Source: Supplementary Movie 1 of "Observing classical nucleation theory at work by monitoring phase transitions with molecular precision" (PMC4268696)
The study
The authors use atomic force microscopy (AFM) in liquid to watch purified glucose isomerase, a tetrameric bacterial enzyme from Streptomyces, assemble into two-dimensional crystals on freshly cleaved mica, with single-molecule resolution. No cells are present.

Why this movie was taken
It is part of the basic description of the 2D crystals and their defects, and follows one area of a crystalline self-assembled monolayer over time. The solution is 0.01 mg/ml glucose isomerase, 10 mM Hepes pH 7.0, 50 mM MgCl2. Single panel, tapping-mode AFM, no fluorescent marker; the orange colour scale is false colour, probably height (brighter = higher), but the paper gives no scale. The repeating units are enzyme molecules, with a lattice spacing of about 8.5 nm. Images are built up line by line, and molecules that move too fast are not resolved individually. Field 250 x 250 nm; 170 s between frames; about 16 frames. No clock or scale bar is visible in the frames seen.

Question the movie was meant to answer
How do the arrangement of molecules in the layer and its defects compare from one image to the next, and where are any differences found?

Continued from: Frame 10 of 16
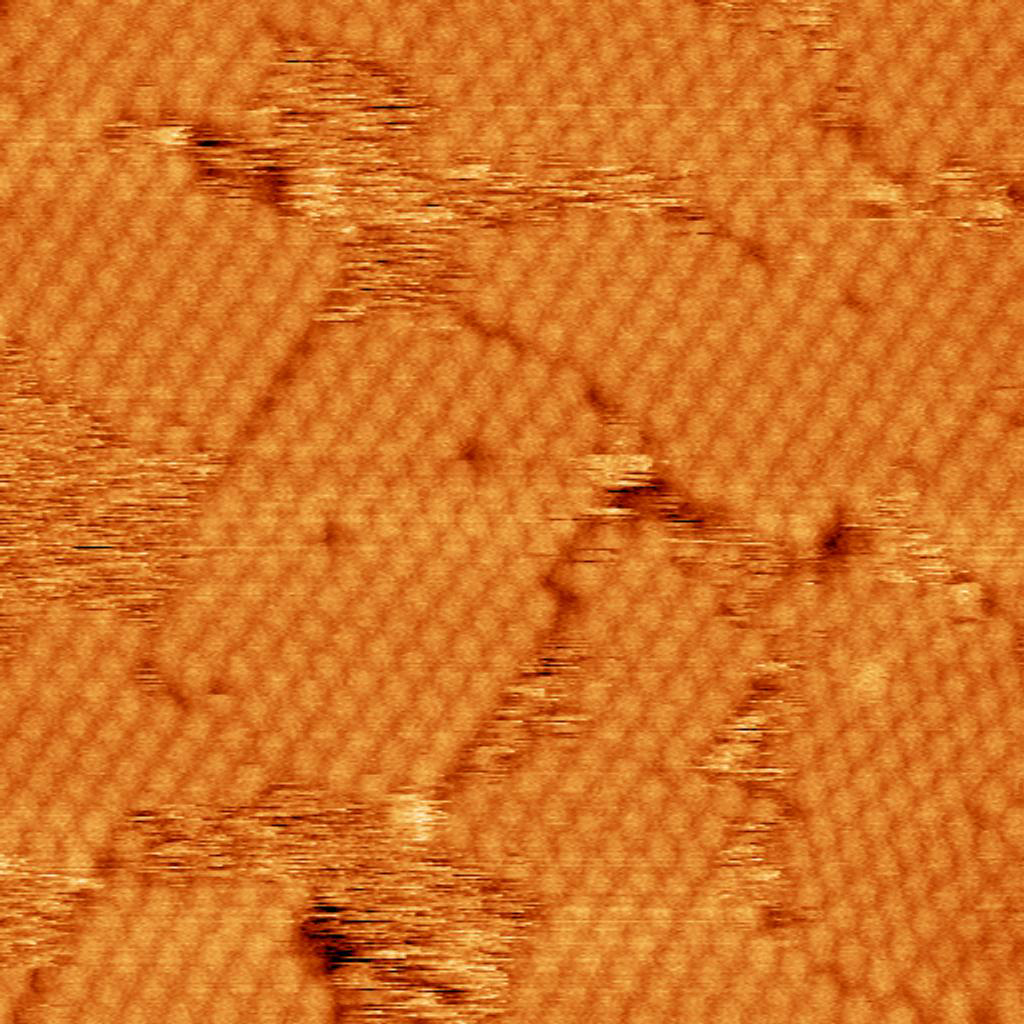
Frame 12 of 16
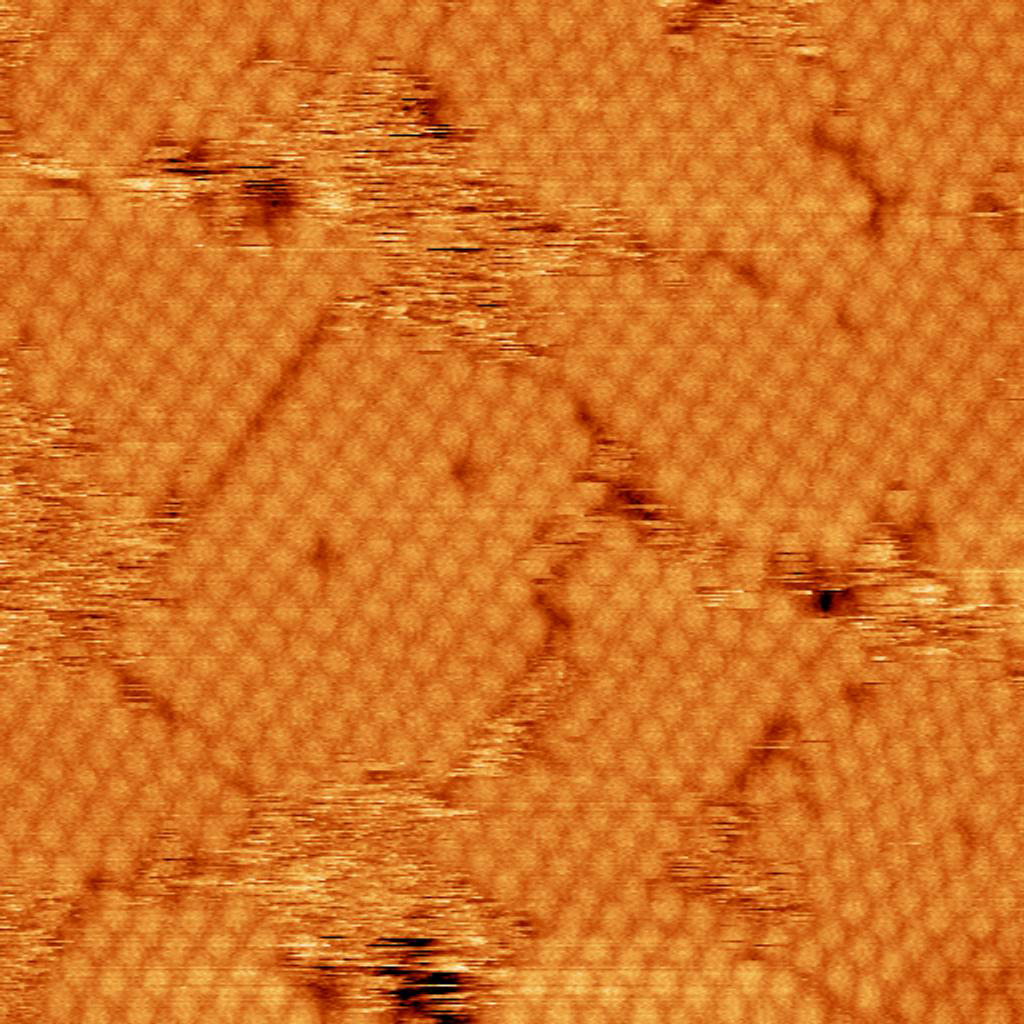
The domains keep trading ground, and the clearest reversal is at the left tip of the upper-right lattice. Tetramers first close much of the streaked channel above it to a narrow groove. In the next 170 s that order is lost: the tip dissolves, and mobile material spreads along the groove separating it from the central domain. This tip is exposed on two sides, so each molecule there probably has few bonds to break.

Elsewhere, the upper-left lattice grows downward beside the central domain, lengthening their groove, while the upper part of the right-hand channel closes. The central domain loses its lower margin, and the gap farther right widens.

Along the lower-left border, the short groove has lengthened into a nearly continuous seam reaching the gap below. The partial merger was therefore not stable; small lattice shifts or local re-binding could have restored the misfit.

In the right-hand lattice, the tall molecule that had occupied a vacancy since about 850 s is gone by the first scan, and the site is empty in both images. It was probably never fully bound, though the tip could have removed it. The central domain's two pits still keep their sites.

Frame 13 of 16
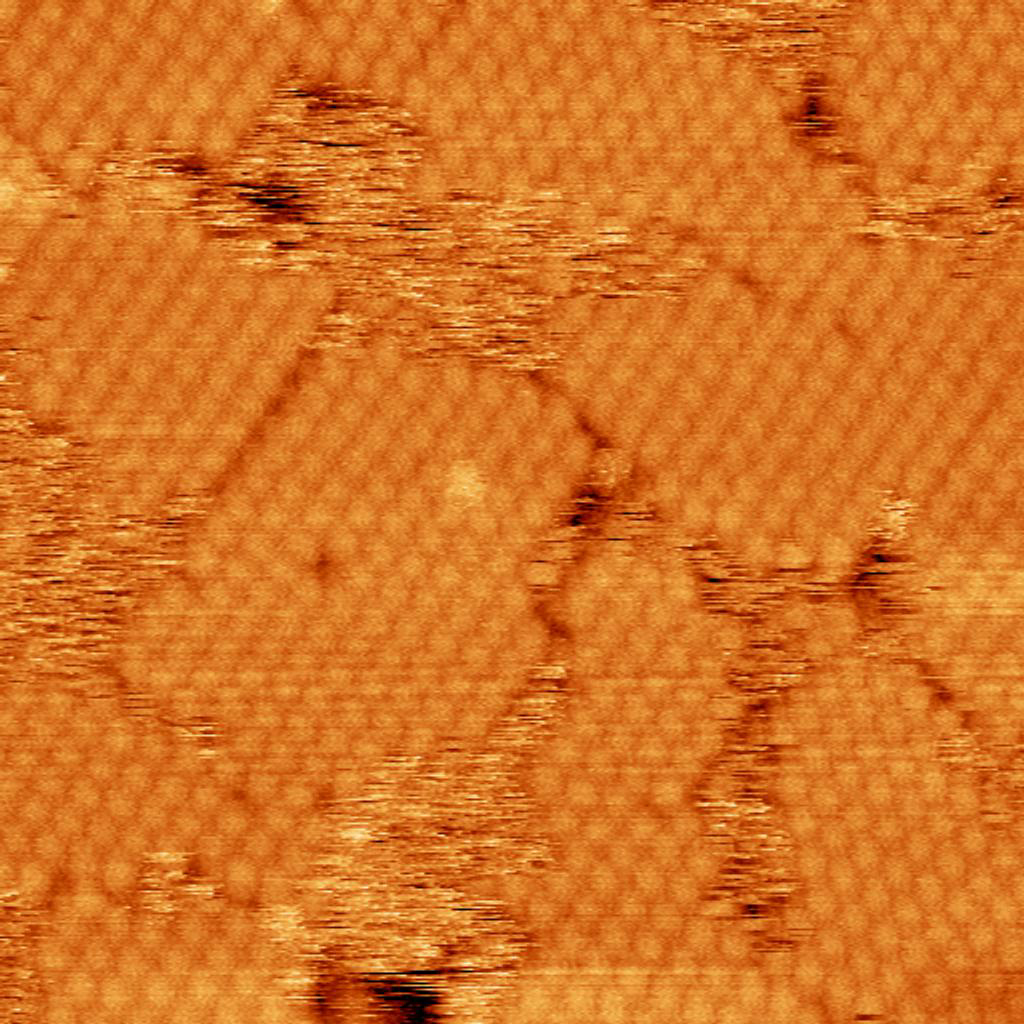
One of the central domain's two long-lived vacancies now appears to have captured an enzyme molecule. After slight drift, the protrusion sits exactly where the upper pit was, while the other pit stays empty. Because packed neighbours surround the site, the molecule probably came from solution or from above the layer. It stands higher than they do, so it may be poorly seated or perched over the hole. The same site held a tall molecule before it became a pit, and a vacancy in the right-hand lattice also held one for several scans. Interior exchange is therefore uncommon rather than absent. That right-hand vacancy is itself no longer visible: molecules at ordinary height cover its place, beside a boundary that was rebuilt in the same interval.

Edges still change far more. Tetramers bridging the right-hand channel give way to a continuous streaked gap, separating the two lattices, and the lattice to the central domain's right loses about two molecules from its lower left edge. Just right of the channel, packed molecules replace part of the mobile gap, leaving a groove farther down. Order is lost near the upper-right groove, while the lower-left lattice grows into the gap below the central domain and part of their seam fades again.

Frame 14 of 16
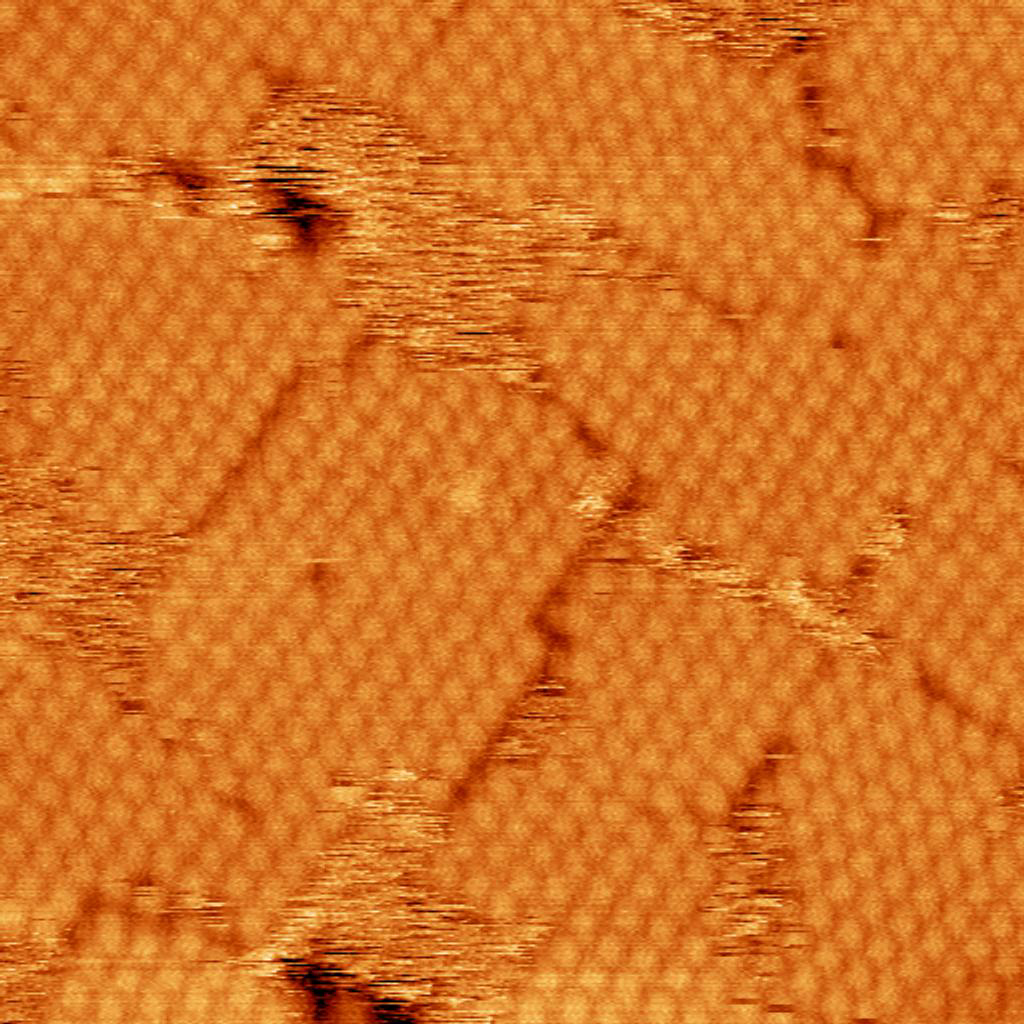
Attachment outpaces loss around the lattice to the central domain's right, which takes ground on three sides. Its left channel closes to a narrow, kinked groove as tetramers pack outward and into the gap below. On its right, molecules again bridge the upper channel, joining the two lattices that separated one scan ago and leaving a mobile pocket farther down. This same stretch has now opened and closed repeatedly, as expected if binding there is reversible and molecules remain available nearby or from solution.

The upper-left lattice extends into the top gap and its groove gains an offset step, while streaks near the upper right give way to a groove. The central domain's left corner erodes, so exchange still runs both ways.

Inside, the molecule captured at the former vacancy stays. It stands out slightly less but still rises clearly above its neighbours, so it has not become an ordinary lattice member; the small drop may be settling or a change in tip imaging. The other pit remains empty.

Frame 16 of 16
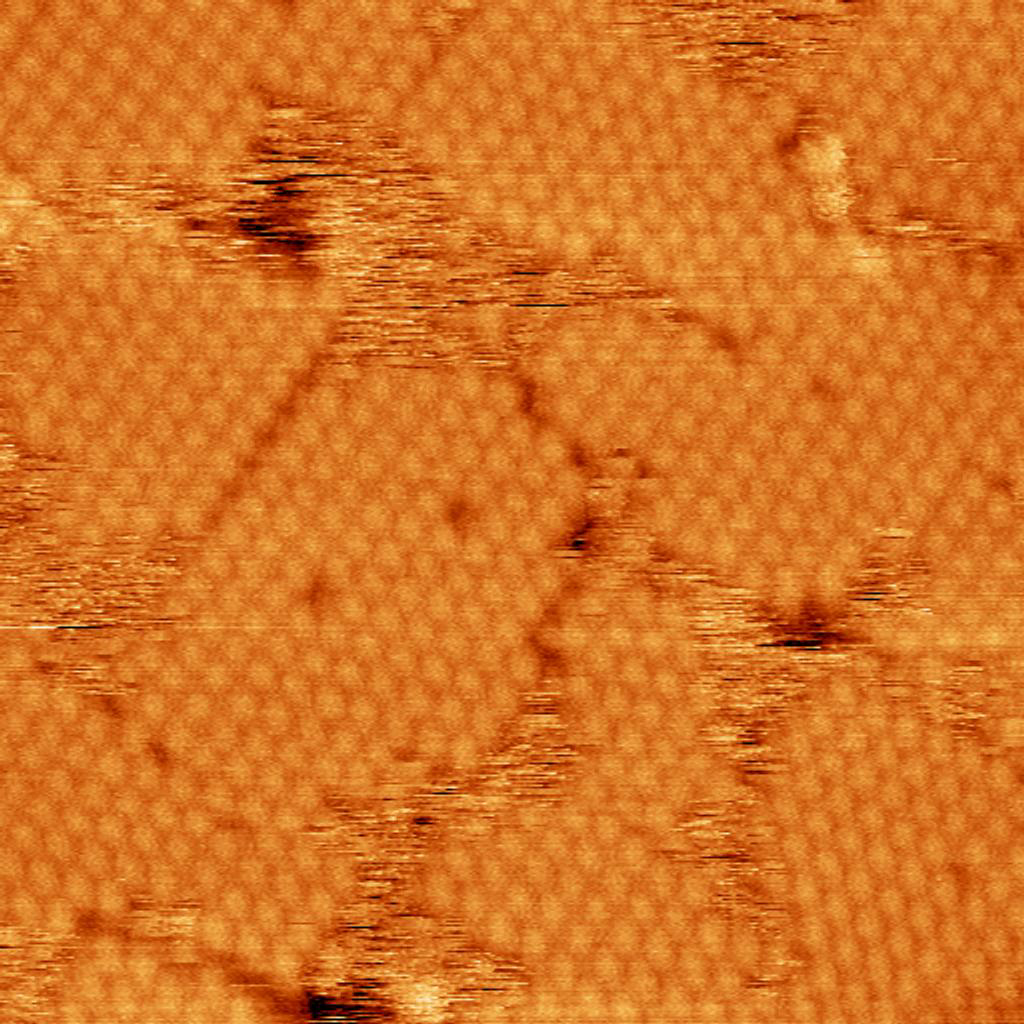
The molecule that refilled the central domain's upper vacancy has left again, so the site is empty beside its unchanged neighbour. In the intervening image its protrusion is as tall as when it first appeared and ends abruptly partway down, as if it departed while being scanned. It was therefore probably never securely incorporated, like the tall molecule that left the right-hand lattice earlier. Weak seating and tip-assisted removal could both contribute.

At the upper right, tall protrusions replace much of a groove between two lattices. Molecules are probably perched over, or squeezed into, space too narrow for a proper site.

Edges still exchange most. The right-hand bridge fails by the first scan and its channel then widens, with a dark patch at the junction that may be bare mica. The central domain loses its right corner and lower-right margin, while packed tetramers narrow the gap below it. The upper-left groove straightens. Boundaries thus keep rearranging around a largely stable interior, without steady progress toward a defect-free layer.

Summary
Glucose isomerase tetramers form a patchwork of 2D crystals on mica, held by reversible contacts with each other and probably by Mg²⁺ bridges to the surface. Most molecules inside a domain keep their sites, whereas those at edges, with fewer neighbours, repeatedly leave and join. At 0 s the layer is nearly complete, with narrow grooves and streaked gaps that probably hold mobile molecules. By 340 s the central domain has lost its lower end, which partly regrows by 680 s. The upper-right lattice takes over the central domain's corner by 1190 s. Loss dominates around the central lattices at 1360 s and attachment at 1530 s. The lower-left lattices join only in part, and by 1870 s their short groove has become a nearly continuous seam. Two vacancies open in the central domain by 680 s. One holds a tall molecule from 2040 s until partway through the 2380 s scan and is empty at 2550 s; the other is not seen refilled. A vacancy in the right-hand lattice, empty from 170 to 680 s, gains a tall molecule at about 850 s and has lost it by 1700 s. The layer rearranges without steadily healing.

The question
The lattice arrangement is largely conserved from image to image within domains, while most differences lie at boundaries and gaps. Edges advance or retreat by several molecules, and grooves open, close and shift (frames 3–16, especially 8, 9, 10 and 12). Interior vacancies keep their sites after drift correction, but their occupancy can change: molecules leave the central domain (frames 4–5), and tall molecules are captured and released in the right-hand lattice (frames 6–11) and the central domain (frames 13–16). The movie answers clearly where differences occur. It answers only partly how they arise, because 170 s sampling hides individual paths, small collective shifts could mimic re-binding, exchange with solution is not seen directly, and tip effects have no control here.

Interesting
1. Two separate vacancies each captured a molecule that stood tall and later left: about 680–850 s in the right-hand lattice (frames 6–10) and roughly 340 s in the central domain (frames 13–15). The central site also held a tall molecule before it first became a pit (frames 3–4). A hole enclosed by neighbours may admit a tetramer only in a poorly seated pose. Confidence is moderate for the tall, temporary occupancy and low for its cause, since the tip could remove such molecules. Faster scanning at several forces and protein concentrations would give capture and release rates.

2. The upper-left groove repeatedly re-forms between the same two domains, even after its edges dissolve (frames 9–10). The rows on its two sides stay offset by roughly a quarter of their 8.5 nm spacing, or about 2 nm, before and after. The domains probably retain a fixed misregister, remembered by their stable interiors. Confidence is moderate, since scan drift distorts each image. Faster scans with less distortion would reveal any small collective shift.

3. Dark patches persist in the top and bottom gaps (frames 5–16) and recur at the right-hand junction (frames 6, 9, 12 and 16), beside streaked material. They read lower than single vacancies, which the tip may not fully enter. They could be bare mica exposed where mobile molecules are sparse, implying coexistence of crystal, mobile layer and empty surface. The paper's growth movie supports a mobile layer: similar streaks fill the field before crystals emerge among them. Confidence is low for bare mica, since feedback artefacts are possible. Calibrated heights, high-speed AFM and varied concentration would test this.

